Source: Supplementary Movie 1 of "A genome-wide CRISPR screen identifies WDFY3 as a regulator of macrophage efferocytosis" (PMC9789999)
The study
The authors run a genome-wide CRISPR knockout screen in primary mouse bone-marrow-derived macrophages for genes that affect efferocytosis, the uptake and clearance of apoptotic cells, and follow up a candidate with binding, uptake, actin and degradation assays.

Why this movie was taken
It is a reference recording of actin in normal cells. Live macrophages from wild-type C57BL/6J mice were transfected with LifeAct-tagGFP2 mRNA, which reports F-actin (green), and stained with CellTracker Deep Red, a dye retained in cells that marks the cytoplasmic area (magenta). They were given apoptotic Jurkat cells (human T cell leukaemia line) that carry no label, so these have no colour of their own. Single panel, both channels merged. The white arrow was added by the authors; the text available does not say what it marks. Scale bar 10 µm. 39 frames; no clock is printed. The paper's similar time-lapse used 30 s intervals for 20 min, but whether that applies here is unsure.

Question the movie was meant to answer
How is F-actin distributed in a macrophage exposed to apoptotic cells, and does it change over time, where and when?

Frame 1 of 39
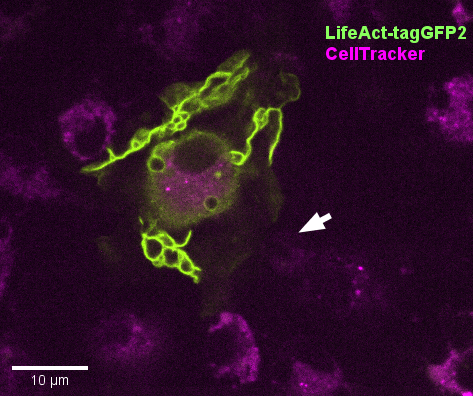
A macrophage clears dying cells by binding phosphatidylserine and other signals on their surface. In phagocytes generally, receptor signalling through Rac then drives Arp2/3-branched actin to push membrane around the corpse as a cup. Once the cup seals, its actin is normally dismantled so that the phagosome can fuse with lysosomes. The recording asks where and when F-actin assembles and disappears in a normal macrophage meeting unlabelled apoptotic Jurkat cells, which can only show up as voids or by the way actin wraps them.

One macrophage expresses LifeAct; its neighbours carry only CellTracker, so their actin is invisible. This cell is already very active: F-actin is concentrated in long, folded peripheral sheets, probably membrane ruffles cut edge-on by the optical section, while the cortex around the cell body and the thin lamella are much weaker. The ruffles close into loops and chains of rings about 1–3 µm across, which could be forming macropinosomes or cups around small apoptotic fragments. Two rings of about 2 µm inside the cell body look like vacuoles still carrying actin, too small for a whole Jurkat cell. The large dark area is probably the nucleus. At the arrow, beyond the faint lamella, no actin has gathered, so no cup is evident there yet.

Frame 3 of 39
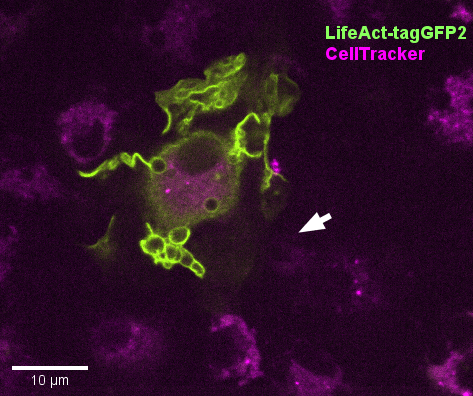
The macrophage is rebuilding its peripheral actin within one or two frames, while the cell body barely changes. This points to rapid filament turnover at the ruffle edges, probably Arp2/3-driven assembly balanced by disassembly. The long ruffle beside the nucleus has split: one part spreads into a folded veil, the other into a separate wavy ridge. On the opposite flank, the narrow loop has reopened as a wider C of F-actin against the cell body, either an unsealed cup or just a folding ruffle.

In the cluster below the cell body, the free, curved arm has closed into a ring about 2–3 µm across and stays closed, as expected if a ruffle folds back to form a macropinosome, although one optical section cannot prove sealing. The two vacuoles keep their rims, so they turn over more slowly than the ruffles.

A CellTracker-positive fragment now touches the flank ruffle. Since the Jurkat cells are unlabelled, it is probably macrophage-derived debris. Still no actin gathers at the arrow.

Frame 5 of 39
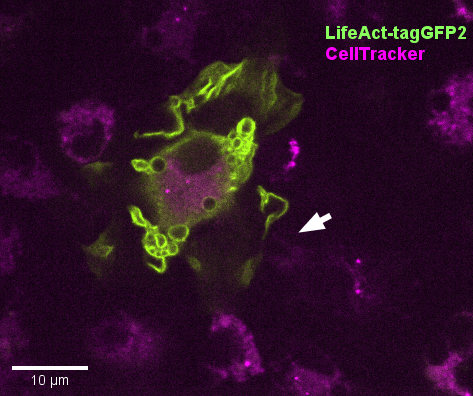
The macrophage is folding its ruffles inward into small compartments. On the flank, the open C of F-actin collapsed within one frame into a cluster of rings, and more rings about 1–2 µm across then packed down along the cell body. A cup held open around a large corpse should not break up this way, so I now favour a folding ruffle, probably forming macropinosomes, though small unlabelled fragments inside cannot be excluded. On the opposite side, the long ridge shrank to a short loop beside the vacuole and its outer part disappeared, so loss of F-actin is about as fast as its assembly.

The CellTracker-positive fragment has separated from the flank ruffle and lies outside the cell, so that contact did not lead to uptake.

Toward the arrow, a faint patch of membrane has gained a sharp, angular F-actin outline, still open and a few micrometres short of the arrow tip. It could be an early cup or another ruffle. Both vacuoles keep their rims.

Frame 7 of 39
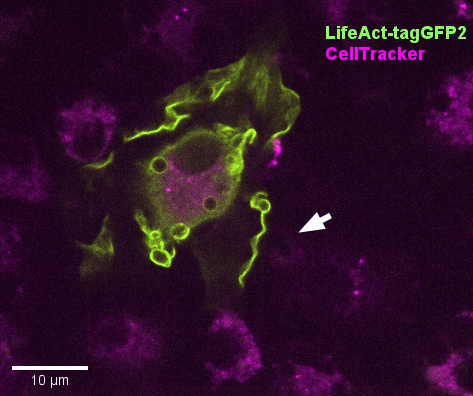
The macrophage is redeploying its F-actin to the edge facing the arrow while older ruffles and rings lose theirs. The angular outline there opened within one frame into a thin, wavy ridge about 12 µm long along the lamella, and its inner end then curled into a ring about 1.5 µm across. A cup gripping a Jurkat cell should bow around a large round void, so a ruffle folding at one end, probably into a macropinosome, now fits better than an early cup. The ridge still stops short of the arrow.

On the flank, the packed rings thinned to a hook and a compact patch. The loop beside the vacuole vanished while the vacuole kept its rim. Actin disassembly or movement out of the optical section could explain either loss.

The CellTracker-positive fragment dropped out of the section for one frame, then reappeared beside a newly sharpened edge of the upper veil. It has shifted by 2–3 µm between sightings yet stays beside this flank, so it may be loosely tethered or simply floating nearby; this contact alone does not show capture.

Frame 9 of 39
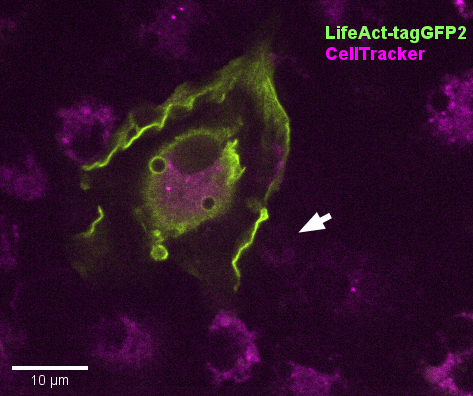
The macrophage is shifting F-actin from small folded compartments into long, extended edges. The upper veil spread diffusely, then tightened within one frame into a smooth edge that now runs down almost to the arrow-facing ridge. On the opposite side, the broken ridge lengthened into a nearly continuous wavy line reaching a neighbouring macrophage. This looks like ruffles and lamella being redrawn around much of the cell, since no edge bows around a Jurkat-sized void.

Meanwhile the rings are being lost. One beneath the cell body filled in and then vanished into the cortex, and the largest ring of the cluster shrank to about 2 µm, as would fit macropinosomes shrinking and shedding actin, or folds simply collapsing. The curl on the arrow-facing ridge tightened into a knot without moving inward, which weakens my macropinosome reading there. Both vacuoles persist.

The bright CellTracker fragment is gone, leaving only a faint streak along the new edge; capture, dispersal and drift out of focus all remain possible.

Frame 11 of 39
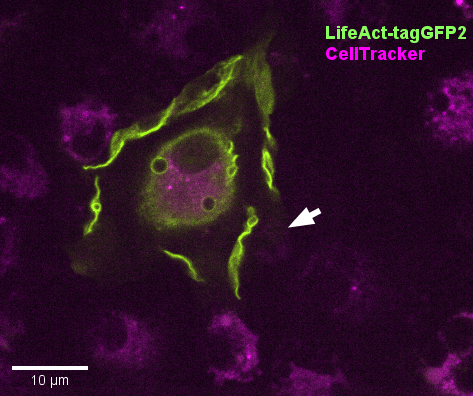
The macrophage is breaking its long edges into separate, sharply folded ridges that now ring much of its margin. The smooth veil edge drew in by about 2 µm and its lower end kinked, then disappeared, leaving a narrow loop about 5 µm long and a gap before the arrow-facing ridge. That ridge's knot reopened into small rings, so it was a dynamic fold, probably curling repeatedly. Another ring, about 1 µm across, formed on the opposite ridge.

Below the cell body, the ring cluster faded while a new ridge grew to about 6 µm farther out, suggesting local loss beside fresh assembly, although actin leaving the optical section remains possible. The flank patch resolved into small loops along the cortex; both vacuoles persist.

The authors' arrow has moved inward toward the gap, so they may be following a site there, but no F-actin cup surrounds a Jurkat-sized void. The CellTracker streak has gone, with no matching new spot inside the cell, so capture is unsupported.

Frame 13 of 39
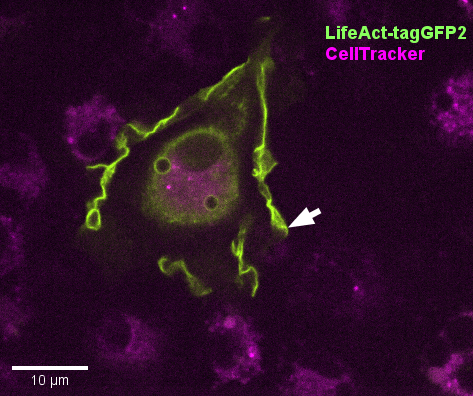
The macrophage is now assembling F-actin at the site the arrow marks. The short loop left from the veil extended downward within one frame, and a faint arc curved from its end, just below the arrow tip, back toward the lower ridge. One frame later the arc had shortened to a weak curved trace and a dense wedge of F-actin ended at the tip. The arc partly outlined an unlabelled space about 5 µm across, so it is the best candidate yet for an early cup. A folding lamellar edge fits equally well, because most of the outline faded and it did not close.

Elsewhere the loops along the flank cortex disappeared almost entirely within one frame, leaving only diffuse cortical signal. The opposite ridges joined, the small ring midway opened out, and a larger ring, about 2 by 3 µm, formed at the far end. Actin is therefore lost near the cell body while the outer margin keeps refolding, although ruffles may also move through the optical section. Both vacuoles keep their rims.

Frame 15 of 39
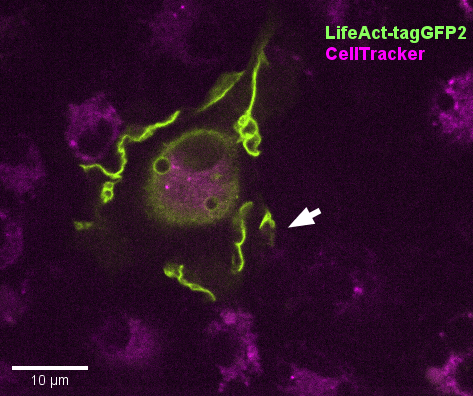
The macrophage is pulling strong F-actin back from the arrow site and folding its margin inward, so the possible cup there has stalled without closing. The dense wedge shrank within one frame, while a weak edge, with a brighter spot on it, still curved below the arrow tip. The wedge then became a small inverted V about 3 µm short of the tip, with only a faint trailing patch. A retracting ruffle or a hesitating cup could both look like this, and a shift out of the optical section remains possible.

Higher along the same edge, a thickened fold sprouted a small loop, and then the edge collapsed into a chain of rings about 1–2 µm across, close to the cell body. The connecting ridge below them has disappeared. The opposite margin behaved similarly: its end ring was lost to a faint patch, while a loop midway contracted into two tiny rings. Both clusters could be forming macropinosomes, but nothing shows they have sealed. The two vacuoles stay in place with their rims, a sign that they are stable compartments distinct from these folds.

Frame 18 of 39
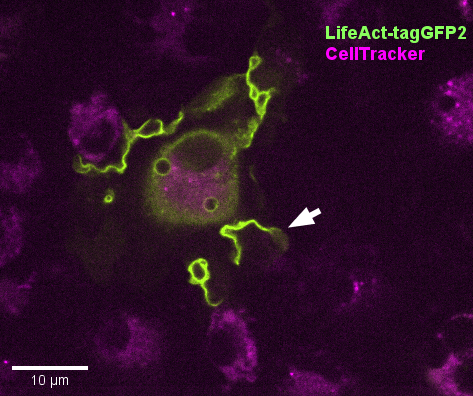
The macrophage is rebuilding F-actin beside the arrow, in a form that now looks more like a cup. The small inverted V and the nearby ridge first joined into a hook, which then opened into a continuous arch. The arch persists over two frames, ends in a faint lobe just below the arrow tip, and bows around an unlabelled space about 6 µm across. Its hollow side faces away from the cell body, as expected of Arp2/3-driven membrane advancing around a shrunken Jurkat cell or fragment, though a bent ruffle could still look like this.

Farther along, the end of the lower ridge opened and rounded up into a smooth ring about 3 µm across, still attached by a tail: another cup or a forming macropinosome. The upper ring cluster instead burst into folded sheets and then stretched outward into a chain, so those rings probably had not sealed. On the opposite side, a paired ring shrank to one of about 1 µm, while F-actin there follows the border of a neighbouring macrophage, a contact rather than engulfment.

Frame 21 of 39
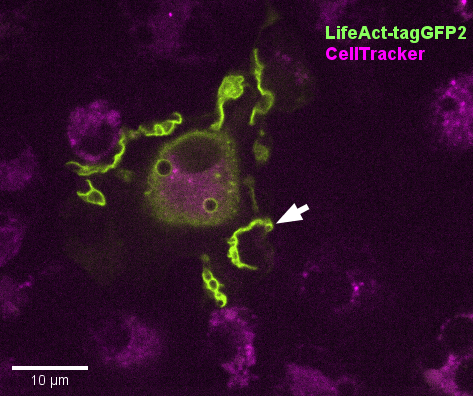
The macrophage now holds a cup-like F-actin structure at the arrow, the strongest sign of engulfment so far. The arch's faint lobe first extended around the outer side of the unlabelled space. The whole outline then tightened into a nearly complete, wrinkled ring about 6 µm across, before the outer side faded to a very weak arc and left a bright C open away from the cell body. This size and persistence fit a shrunken Jurkat cell or apoptotic body, probably gripped by Arp2/3-branched actin, although the target itself cannot be seen. Actin stays strong and folded on the side nearest the cell body, whereas Fc-receptor cups around beads of about 8 µm clear their base while the rim advances (PMC4634337). Because a weak arc remains, membrane probably still covers part of the outer side with little F-actin in this section, but a partly retracted arm is also possible; sealing is unproven.

Elsewhere the smooth 3 µm ring collapsed into a chain of roughly 1 µm rings, so it was probably a ruffle rather than a second cup. The upper veil drew into a continuous edge, then broke into a stalked knot and separate ridges. Both vacuoles persist, the lower one with a brighter rim than before.

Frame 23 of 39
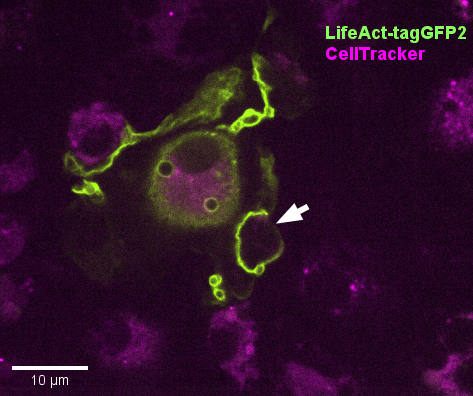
The macrophage is extending its cup further around the unlabelled target at the arrow, which strengthens the case for engulfment. The folded inner wall smoothed out first, while the lower arm began curling outward. Strong F-actin then ran on around the outer side, leaving a gap of roughly 4 µm just below the arrow tip that is bridged only by a very weak edge, probably membrane with little F-actin. The outline, now about 6 by 8 µm, is smooth and evenly curved, as expected of membrane pressed against a rounded Jurkat cell or fragment. The wrinkles probably supplied membrane for this advance, with Arp2/3-driven assembly pushing the rim. Actin persists along the inner wall, so the base has not cleared and sealing is still unproven. A diffuse actin sheet now meets the cup's upper end, perhaps lamella linking it to the cell.

Elsewhere ruffling continues: the stalked knot spread into a broad veil joined to the edge along the neighbouring macrophage, while the lower chain reduced to two rings about 1–1.5 µm across, possibly macropinosomes. Both vacuoles persist.

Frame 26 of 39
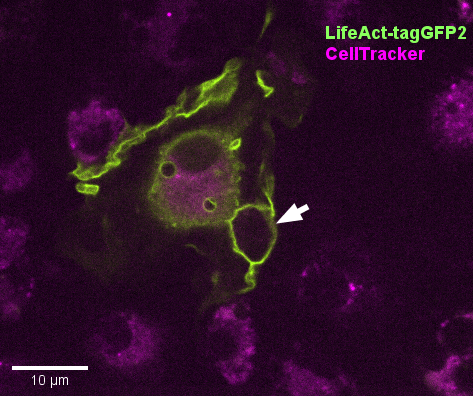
The macrophage has now closed its F-actin around the unlabelled target at the arrow. The outer gap filled in within one frame, and the ring has stayed continuous in this optical section since. This is the expected outcome when the two arms of a cup meet, probably driven by Arp2/3, although an opening above or below the section would be missed.

The ring, about 6 by 7.5 µm, then shifted roughly 1 µm inward until its wall touched the cell body, as if the target were being drawn in. Its once-strong inner wall is now thinner and nearer in brightness to the outer side, suggesting actin is thinning at the base, but the coat has not been shed. Actin tails at both ends probably mark ruffles that still join it to the lamella.

Meanwhile the upper chain and the two lower rings largely lost their actin, while the edge along the neighbouring macrophage refolded. The lower vacuole's rim dimmed for one frame, then returned with a bright bar across it, possibly a membrane fold; the dimming may be a focus shift.

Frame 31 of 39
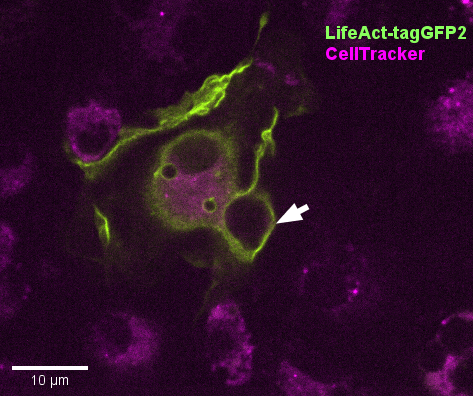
The macrophage is drawing the enclosed target into its cell body and starting to dismantle the actin around it. The tail at the ring's far end vanished within two frames. The ring then settled about 1.5 µm inward, and its contact with the CellTracker-positive cytoplasm broadened until the body's cortex ran continuously into its wall. The coat stayed crisp at first, then dimmed and blurred on the cell-body side: there its F-actin above the neighbouring cytoplasm fell by about two thirds, mostly by frame 30, while the outer and distal walls stayed brighter. Thinning base-first fits a maturing phagosome, probably through severing and depolymerisation by factors such as cofilin, although slight defocus could contribute. The void widens in this section to about 6.5 by 8 µm, roughly 15% more area, so the target is not visibly shrinking. Residual actin means coat removal is incomplete, and sealing remains unproven.

The ruffle beside the phagosome sharpened into a continuous ridge, while rings along the neighbour-facing edge formed and unfolded within a few frames. Actin loss is therefore local, not cell-wide. The bar across the lower vacuole vanished within one frame; both vacuoles persist.

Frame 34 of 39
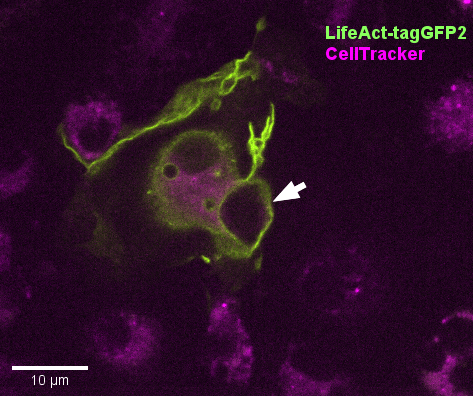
The macrophage is settling the enclosed target deeper into its body while actin around it stays unevenly distributed. The void moves roughly 0.5–1 µm closer to the body centre, widens by a further 15% or so in this section, indents the CellTracker-positive cytoplasm and nearly touches the lower vacuole. On the upper outer side, the crisp wall became a broad, diffuse band, and the lower pole gained a similar diffuse wedge. Cytoplasm carrying sparse actin has probably spread between the target and the outer surface, as expected of an internalised phagosome. The lower outer wall stays bright and may be largely cell-surface cortex. The inner wall remains a thin, continuous line no weaker than before, so base-first coat removal has paused, and defocus may have contributed to the earlier blur there.

The ridge beside the phagosome crossed into an X and then forked, so assembly continues nearby. Along the neighbour-facing edge, two rings formed; one, about 1 µm across, then separated and dimmed, a plausible macropinosome. The distant flank ruffle faded. The lower vacuole's rim dimmed again, possibly from focus, while the upper one keeps its size but with a rim that has weakened gradually.

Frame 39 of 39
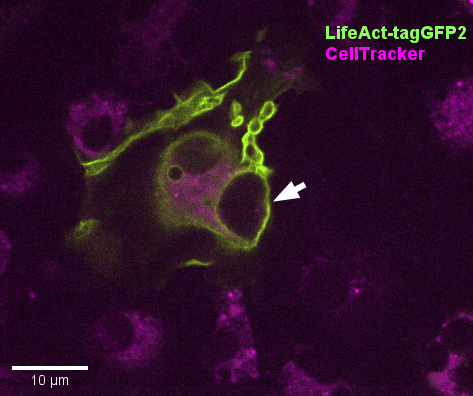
The macrophage ends the movie with its target held in the cell body and F-actin increasingly one-sided around it. The inner wall is a thin, weak line with CellTracker-positive cytoplasm directly against it and spreading along its lower side, while the outer wall brightened by roughly 40% and stayed so. This fits low actin on the cytoplasmic side and strengthened cell cortex on the outside, but the coat is not fully shed. The diffuse outer band I read as intervening cytoplasm narrowed to a single crisp line by frame 37, so that evidence for full internalisation is weaker. The void has widened again, to about 7 by 9.5 µm, so no digestion is evident; a swelling or flattening target, or a different level through it, could explain this.

Beside it, the forked ridge folded into loops. One looked detached, then rejoined a chain of rings rooted at the phagosome's upper end, so apparent separation in one section does not prove scission. The neighbour-facing edge kept refolding, and its hook around the neighbouring macrophage disappeared in the last frame. Actin assembly therefore continues at the margin. The lower vacuole has narrowed and its rim has nearly vanished, through shrinkage, actin loss or a focus shift; the upper one persists with a weak rim.

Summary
A macrophage engulfs a dying cell by pushing actin-driven membrane around it, then normally removes that actin so the phagosome can mature. One LifeAct-expressing macrophage ruffled throughout, with F-actin edges folding into rings and reopening within one or two frames. In frames 12–15, F-actin gathered at the arrow and then largely withdrew. By frames 17–18 an arch bowed around an unlabelled space about 6 µm across, which became a C-shaped cup with a very weak outer side (21), nearly enclosed it (23), and formed a continuous ring from frame 24. The ring then moved inward, joined the cell body (26–31) and indented the CellTracker-positive cytoplasm (34–39). F-actin on its inner wall, above the neighbouring cytoplasm, fell by about two thirds between frames 27 and 31 and then held, while the outer wall brightened late (35–39). If frames are 30 s apart, which is unconfirmed, the step from arch to closed ring took about 3.5 min and the movie about 19 min. The target is inferred from the void, and one optical section cannot prove sealing.

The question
F-actin is concentrated in peripheral ruffles, in the cup and in rims around small vacuoles; the cell-body cortex is weaker. It does change: ruffles rebuild throughout, and at the arrow F-actin extends around the probable target (17–23), encircles it (24), then weakens on the cytoplasmic side soon after closure (27–31). Cytoplasmic LifeAct signal stayed level, so bleaching does not explain this loss. The movie answers the question partly. It shows clearly where F-actin assembles, that a persistent ring forms and that its inner side loses actin first. It does not show complete coat removal: the bright outer wall at frame 39 could be phagosomal actin, cell-surface cortex or both. It follows one cell and one target, without a printed clock, a target label or depth information.

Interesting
First, the cup arose from a ruffling margin after an earlier gathering of F-actin that stalled (12–15), and its wrinkled wall smoothed as it advanced (21–23). Ruffles may probe for targets and store membrane for cups. Confidence is moderate; labelled targets, fast volumetric imaging and Rac or Arp2/3 inhibition could test this.

Second, the void in this section widened almost steadily after closure, from roughly 6 by 7.5 µm (26) to 7 by 9.5 µm (39), about 50% more area. The target may be flattening or the phagosome swelling, but a gradually changing level through it is also possible. The widening is clear, its cause is not; volume measurements with a labelled target and a pH sensor would help.

Third, the two vacuoles changed independently. The upper kept its size of about 2 µm while its rim lost more than half its contrast; the lower brightened around frames 18–24, then narrowed and nearly lost its rim after frame 34. Opposite changes in one cytoplasm argue against bleaching alone, though focus may contribute. These could be older phagosomes or macropinosomes that retain or regain actin. Their identity is unknown; dextran pulse-chase with LAMP1 and phalloidin could establish it.

